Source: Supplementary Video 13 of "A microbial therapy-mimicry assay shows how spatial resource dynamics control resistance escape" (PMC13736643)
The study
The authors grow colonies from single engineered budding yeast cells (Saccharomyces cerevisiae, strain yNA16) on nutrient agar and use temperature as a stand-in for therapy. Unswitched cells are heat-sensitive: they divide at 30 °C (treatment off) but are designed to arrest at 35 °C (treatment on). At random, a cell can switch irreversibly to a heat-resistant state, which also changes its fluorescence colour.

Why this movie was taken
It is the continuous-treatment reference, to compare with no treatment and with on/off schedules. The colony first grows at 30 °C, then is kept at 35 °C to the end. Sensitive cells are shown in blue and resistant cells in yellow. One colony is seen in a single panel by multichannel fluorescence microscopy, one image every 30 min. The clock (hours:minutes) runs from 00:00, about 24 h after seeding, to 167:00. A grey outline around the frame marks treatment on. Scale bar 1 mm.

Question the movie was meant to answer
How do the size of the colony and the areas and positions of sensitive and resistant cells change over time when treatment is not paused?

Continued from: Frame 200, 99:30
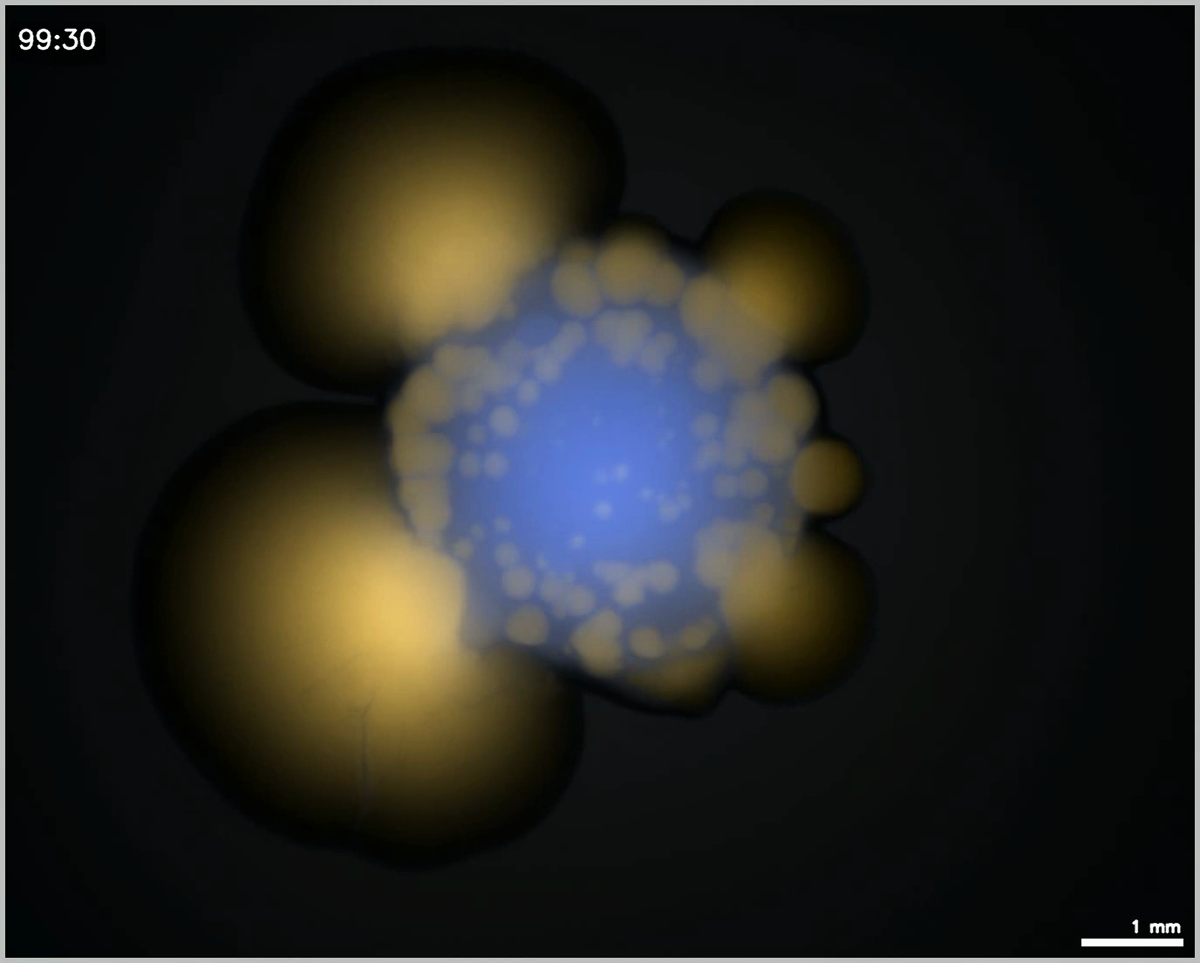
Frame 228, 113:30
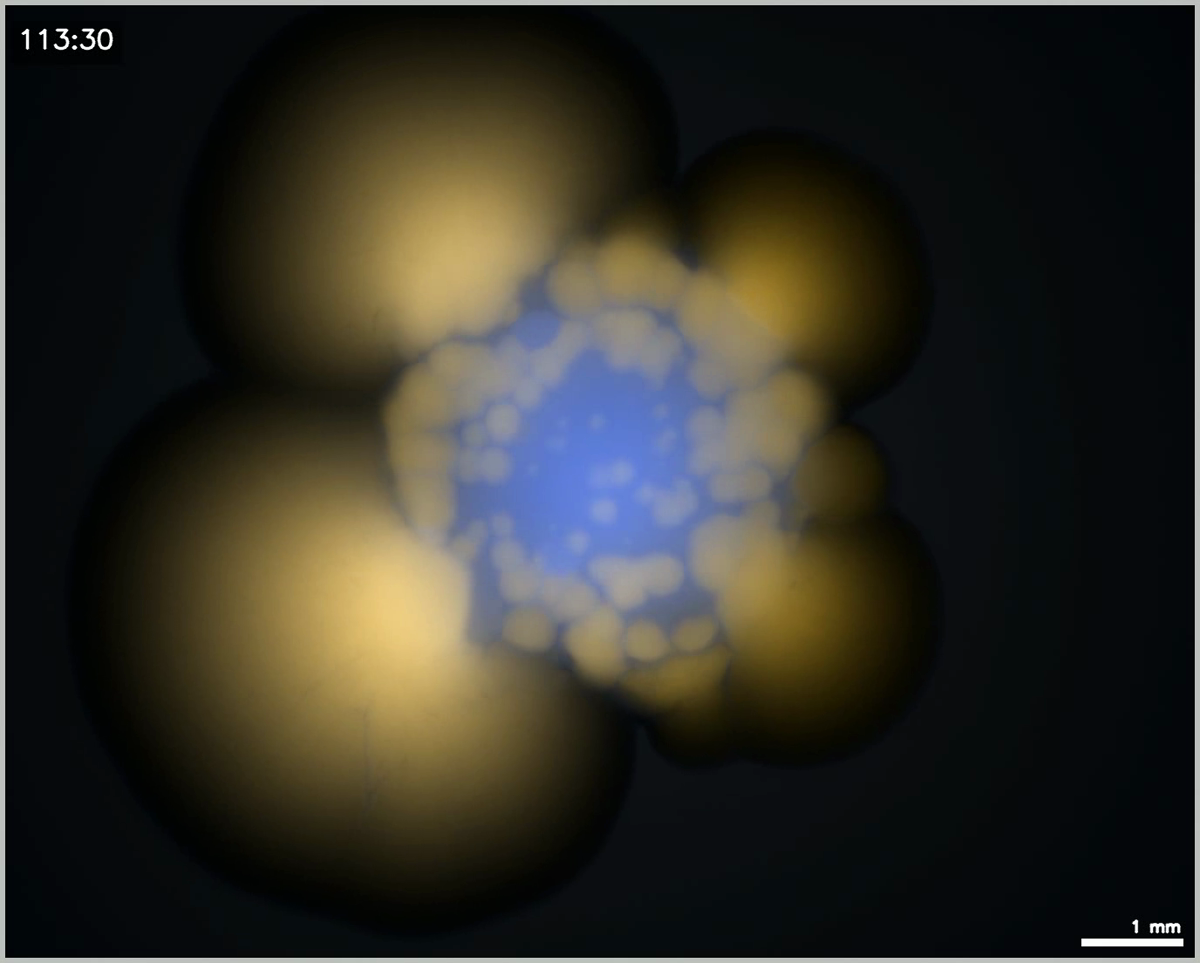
The resistant clones on open agar now expand at nearly the same pace, and their territories are closing around the arrested colony. The two early lobes widen to about 5.5 and 4.9 mm, and the two later ones reach about 2.4 to 2.5 mm. All four outer fronts advance roughly 0.045 mm per hour. The early lobes have slowed slightly, probably as nutrients run down, so their size advantage reflects earlier escape more than faster growth. The second lobe is reaching the image border, so its full extent will soon be missed.

Neighbouring clones now compete for space. The early pair meets along a dark seam, where cells are probably sparse and starved. The small late clone between the opposite lobes advances only about 0.015 mm per hour and falls behind as they flank it, so reaching agar late brings little benefit.

Inside, foci near the rim merge into an almost continuous ring without migrating. Central foci enlarge only slightly, and the visible sensitive core shrinks, probably through overgrowth.

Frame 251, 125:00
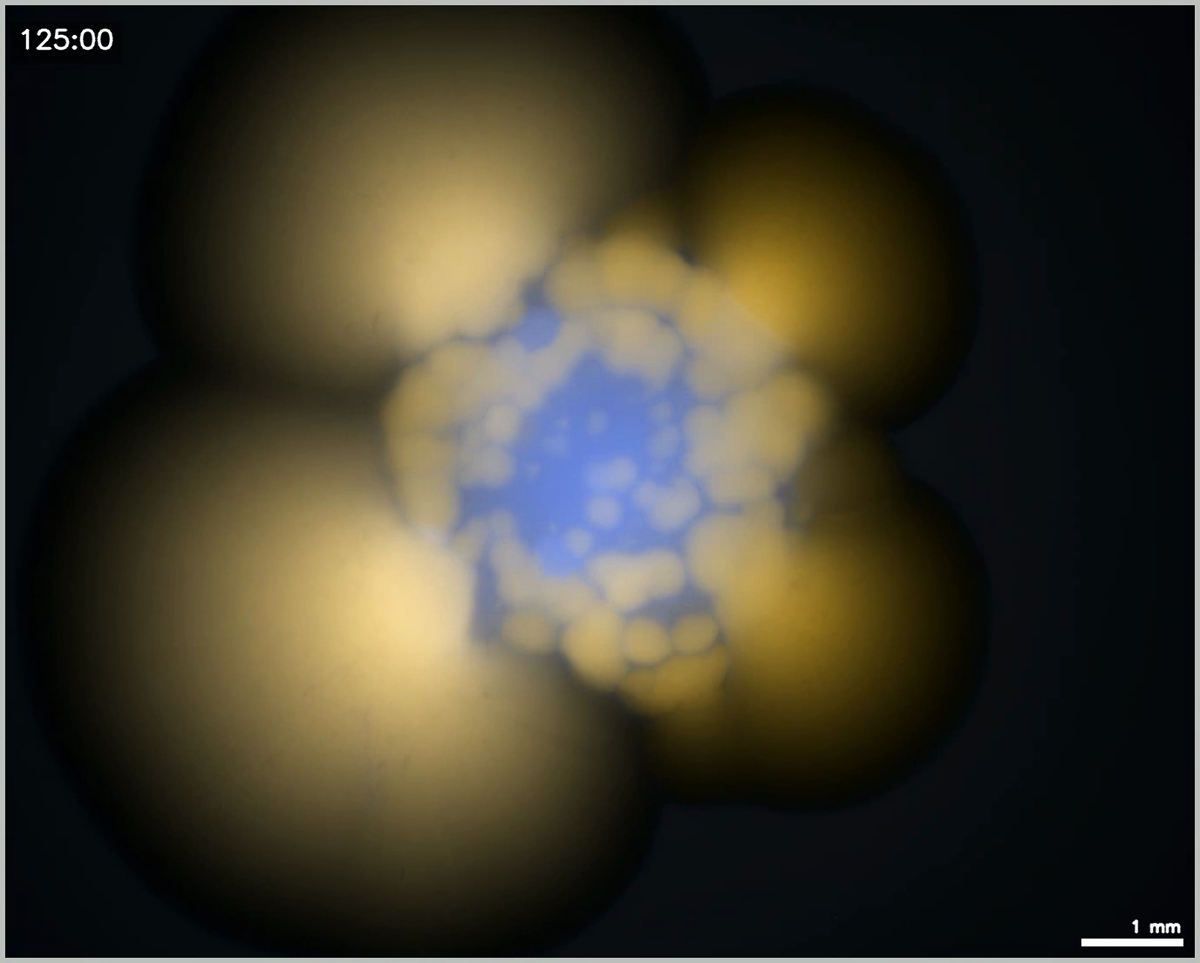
The resistant clones are now sealing the arrested colony off from open agar, so growth is concentrating in fronts that still face outward. The two early and two later lobes all advance by about 0.45 mm, or 0.04 mm per hour, slightly below the previous 0.045. Such a shared, mild slowdown suggests declining nutrients rather than a difference between clones. The first lobe is now about 6.2 mm wide, but both early lobes reach the image border, so their full area can no longer be measured.

Where clones meet, they stop spreading. The early and later lobes close against each other at both ends of the colony, leaving dark seams. The small late clone gains only about 0.2 mm and dims while its neighbours stay bright, so its cells are probably thinly spread and starved between two competitors.

Inside, near-rim foci merge further without moving and central foci enlarge slightly. Visible sensitive cells persist in a smaller core and a few strips between clones, held but not eliminated.

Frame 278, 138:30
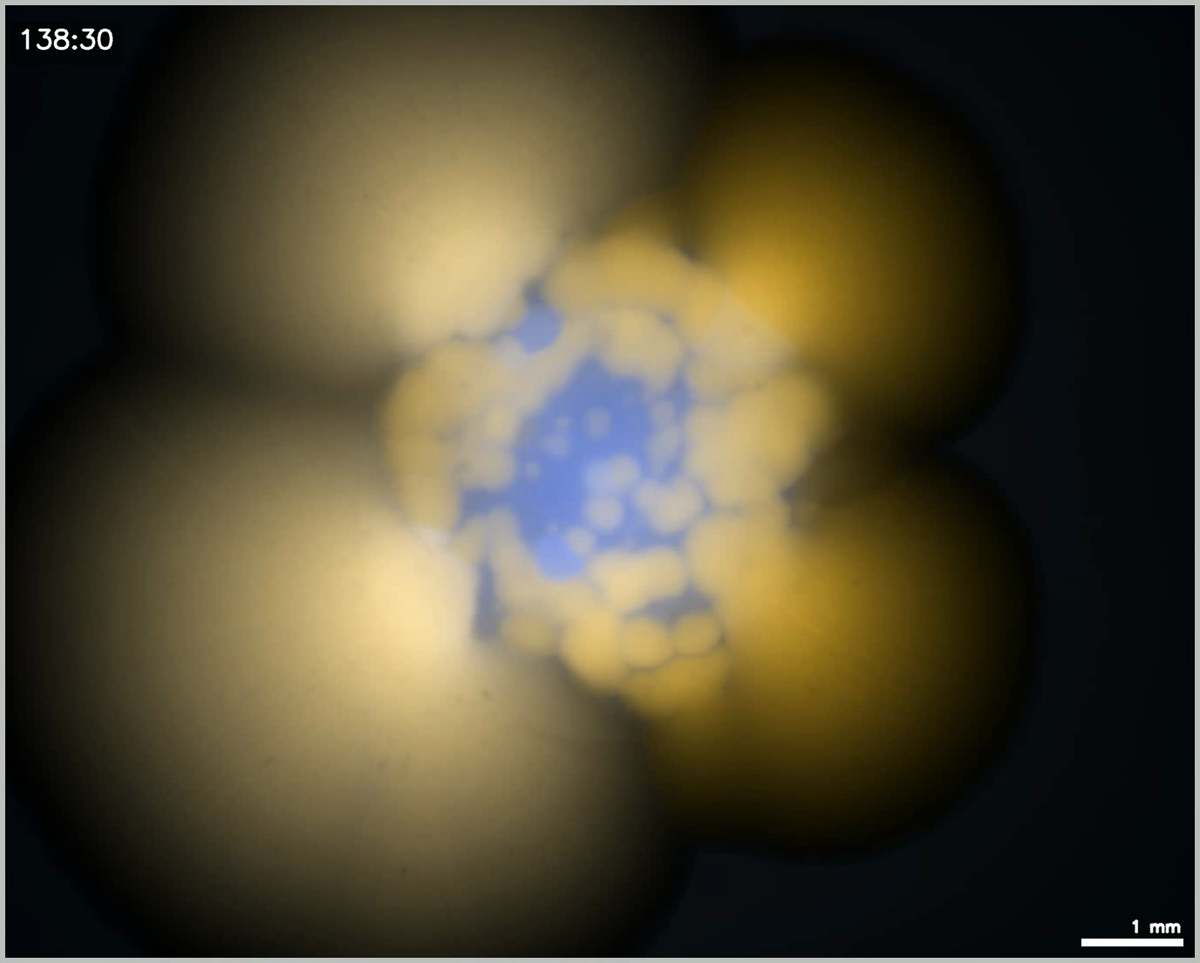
The resistant clones keep pushing outward where they face open agar, but every front is slowing together. The two later lobes and the measurable side of one early lobe each advance about 0.5 mm, or 0.035 to 0.04 mm per hour, slightly below the previous interval. That shared decline still points to shrinking nutrients. Both early lobes are cut off by the image border, so total resistant area is now underestimated.

The small late clone has effectively lost. The two later lobes close in front of it, shutting it off from all but a narrow notch of agar, and it dims further. Its cells were resistant to heat, so position and timing limited them.

Inside, clones enlarge only slowly, but the area where sensitive cells dominate still falls from about 5 to 4 mm² as neighbouring clones spread over and merge around the core. The cells that remain are probably starved as well as arrested.

The early lobes also keep more signal in the sensitive-cell channel than the later ones, about three times as much at the same distance behind their fronts, and the signal steps sharply where an early and a later lobe abut. That points to a trait carried by each lineage, such as a difference in marker expression, more than to autofluorescence from thicker growth.

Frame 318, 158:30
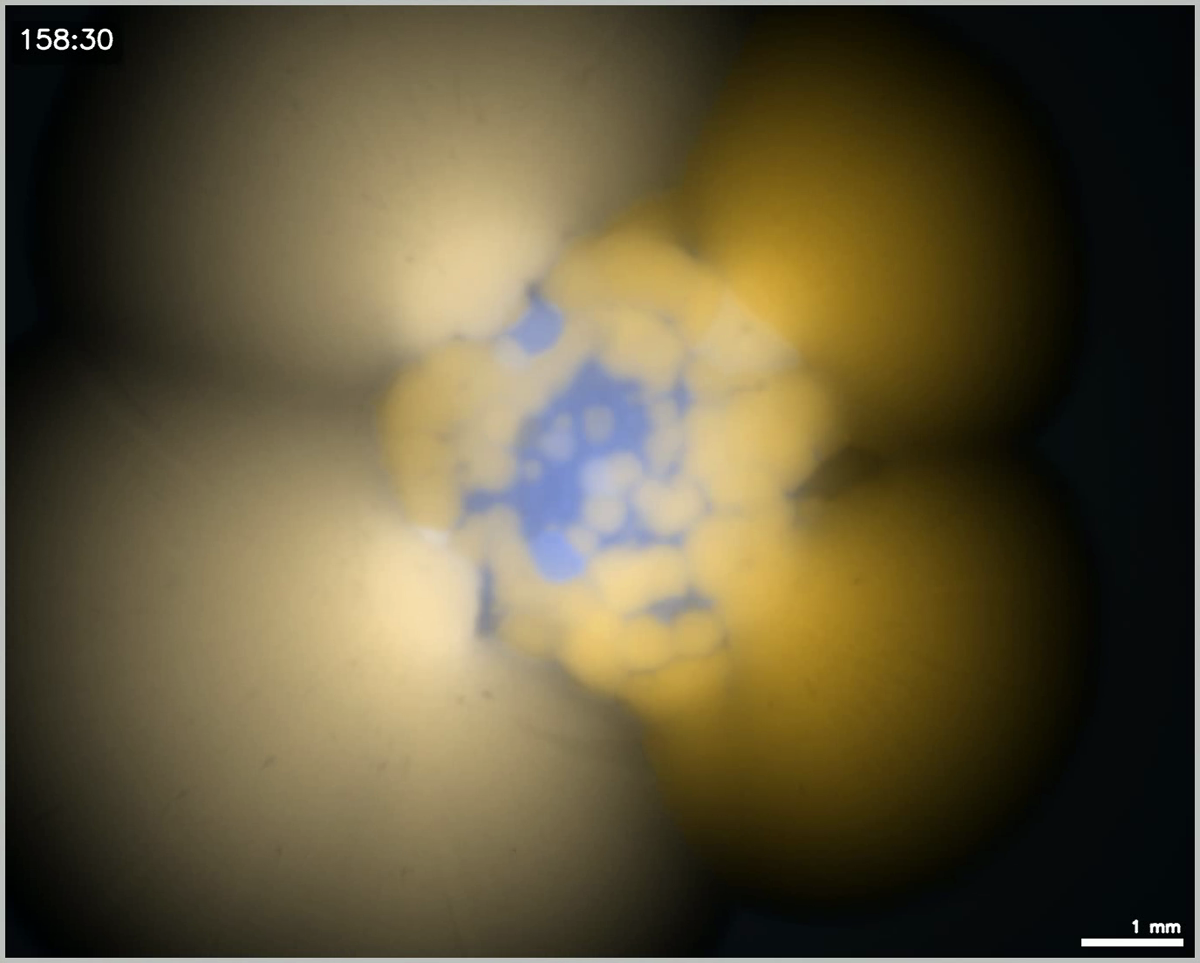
Resistant cells are still extending the colony under unbroken heat, but ever more slowly. Over 20 h, the outer fronts of the two later lobes and the measurable flank of one early lobe advance about 0.6 mm, or 0.03 mm per hour, down from 0.035 to 0.04. The advance is gradual, without a sudden stop, which still fits a shared, shrinking nutrient supply; drying agar could contribute. Both early lobes run out of view, so their area remains underestimated.

The small late clone is now fully enclosed. The two later lobes join farther outward and press in from both sides, shrinking it to a dark wedge, so its cells are probably squeezed or overgrown as well as starved.

In the interior, central foci widen slightly and some touch, but none moves. Sensitive cells still show in the eroded core and narrow strips after roughly 140 h of heat: contained and partly covered, but not eliminated. Two sharply bounded patches about 0.5 mm wide, at the core's edge and beside it, stand out with stronger sensitive-cell signal than their surroundings, without clearly spreading. Persistent fluorescence does not prove that these cells remain alive.

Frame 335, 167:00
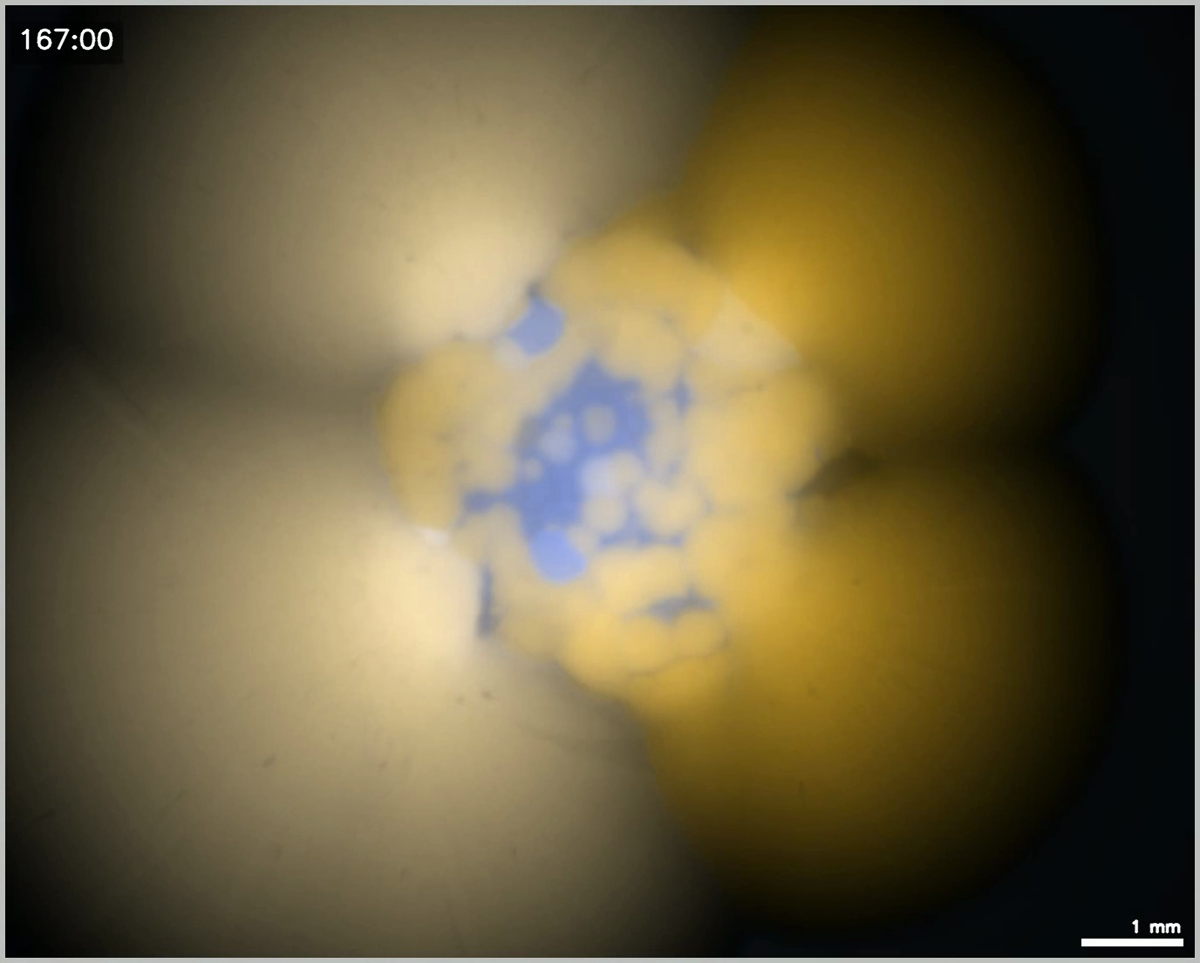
The resistant clones are still expanding at the end of the movie, after 149 h of unbroken heat, and nearly all visible growth is at fronts facing open agar. The two later lobes each advance about 0.2 to 0.25 mm in 8.5 h, just under 0.03 mm per hour. That is only slightly below the previous pace, so the decline is shallow and nutrients are probably reduced but not exhausted.

Behind those fronts the colony is almost static. Central foci and the sensitive core keep their outlines, as expected if the interior is starved as well as crowded. The trapped late clone is the exception: its dark wedge narrows a little further as its two neighbours press in.

Continuous treatment thus held the sensitive cells but did not contain the colony: resistant clones that reached the edge early took most of the new ground, while clones inside, probably just as heat-resistant, stayed small. Sensitive signal persists, though its cells' viability is unknown, and total resistant area exceeds what the image captures.

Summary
Yeast cells cannot move, so each clone expands by division into food and space nearby. At 30 °C the sensitive cells grew steadily from a colony about 0.8 mm wide (00:00) to 3.4 mm (18:00), when heat came on. The edge first ran slightly faster, then braked gradually: the colony reached 3.8 mm at 20:30 and about 4.5 mm by 33:00, after which it barely moved. Arrest thus took about 15 h. The study's untreated colony kept widening throughout, so heat, not starvation, stopped this one.

Resistant clones became visible from about 45:30. One bulged through the rim by 49:30 and a second by 55:30, while dozens of enclosed foci appeared by 68:00, probably from separate switches. Enclosed clones spread about 0.01 mm per hour. Two sped up to about 0.05 after reaching open agar between 78:30 and 99:30, the same as the early lobes, so position strongly limited growth. By 125:00 the lobes were sealing in the arrested colony. All measurable fronts then slowed together to just under 0.03 mm per hour by 167:00, probably as nutrients declined; the untreated colony's edge also slowed as it grew.

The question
Under unbroken heat, the colony pauses near 16 mm² (38:00), then regrows through resistant cells to about 22 mm² (78:30), 40 (99:30) and 70 (125:00). Resistant area goes from undetectable to small rim patches (55:30), exceeds the original colony's area outside its rim by about 92:00, and covers most of the 111 mm² field by 167:00. Resistant lobes lie outside and smaller clones inside. The visible area dominated by sensitive cells shrinks to a central core and strips, roughly 2 to 2.5 mm².

The movie answers clearly for order and position, but only partly for area. Background obscures early clones, both early lobes leave the image by 125:00, and the view from above cannot show covered sensitive cells. One colony gives no measure of variability, although a second continuous-dose colony from the study repeats the arrest, the late lobes and the enclosed foci.

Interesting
First, two sharply bounded patches with stronger sensitive-cell signal lie within and beside the core. They emerge between about 99:30 and 113:30 and brighten, but stay about 0.5 mm wide. They could be cells that escaped arrest without losing the sensitive-cell fluorescence, or just uncovered thick regions. In the study's second continuous-dose colony, one lobe with strong sensitive-cell signal does grow out at 35 °C, so such cells may exist. Confidence is low. Pick them, regrow them at 35 °C and sequence them.

Second, the two early lobes carry about three times more sensitive-channel signal than the later lobes at the same distance behind the front, with a sharp step where they meet. The second continuous-dose colony shows similar sharp steps between lobes. That favours a trait inherited by each lineage, perhaps marker copy number or expression, over autofluorescence from thick growth, but the cause is unproven. Flow cytometry of each lobe, with unlabelled controls, would separate these.

Third, after heating the rim sped up slightly, kept advancing for many hours, then stopped unevenly; the second colony does the same. Inherited functional protein may dilute through divisions, giving switching extra time; faster growth at the higher temperature, cell enlargement or slow agar warming could contribute. The delay is certain, the mechanism is not. Log agar temperature, and follow single rim cells' divisions and sizes after the shift.

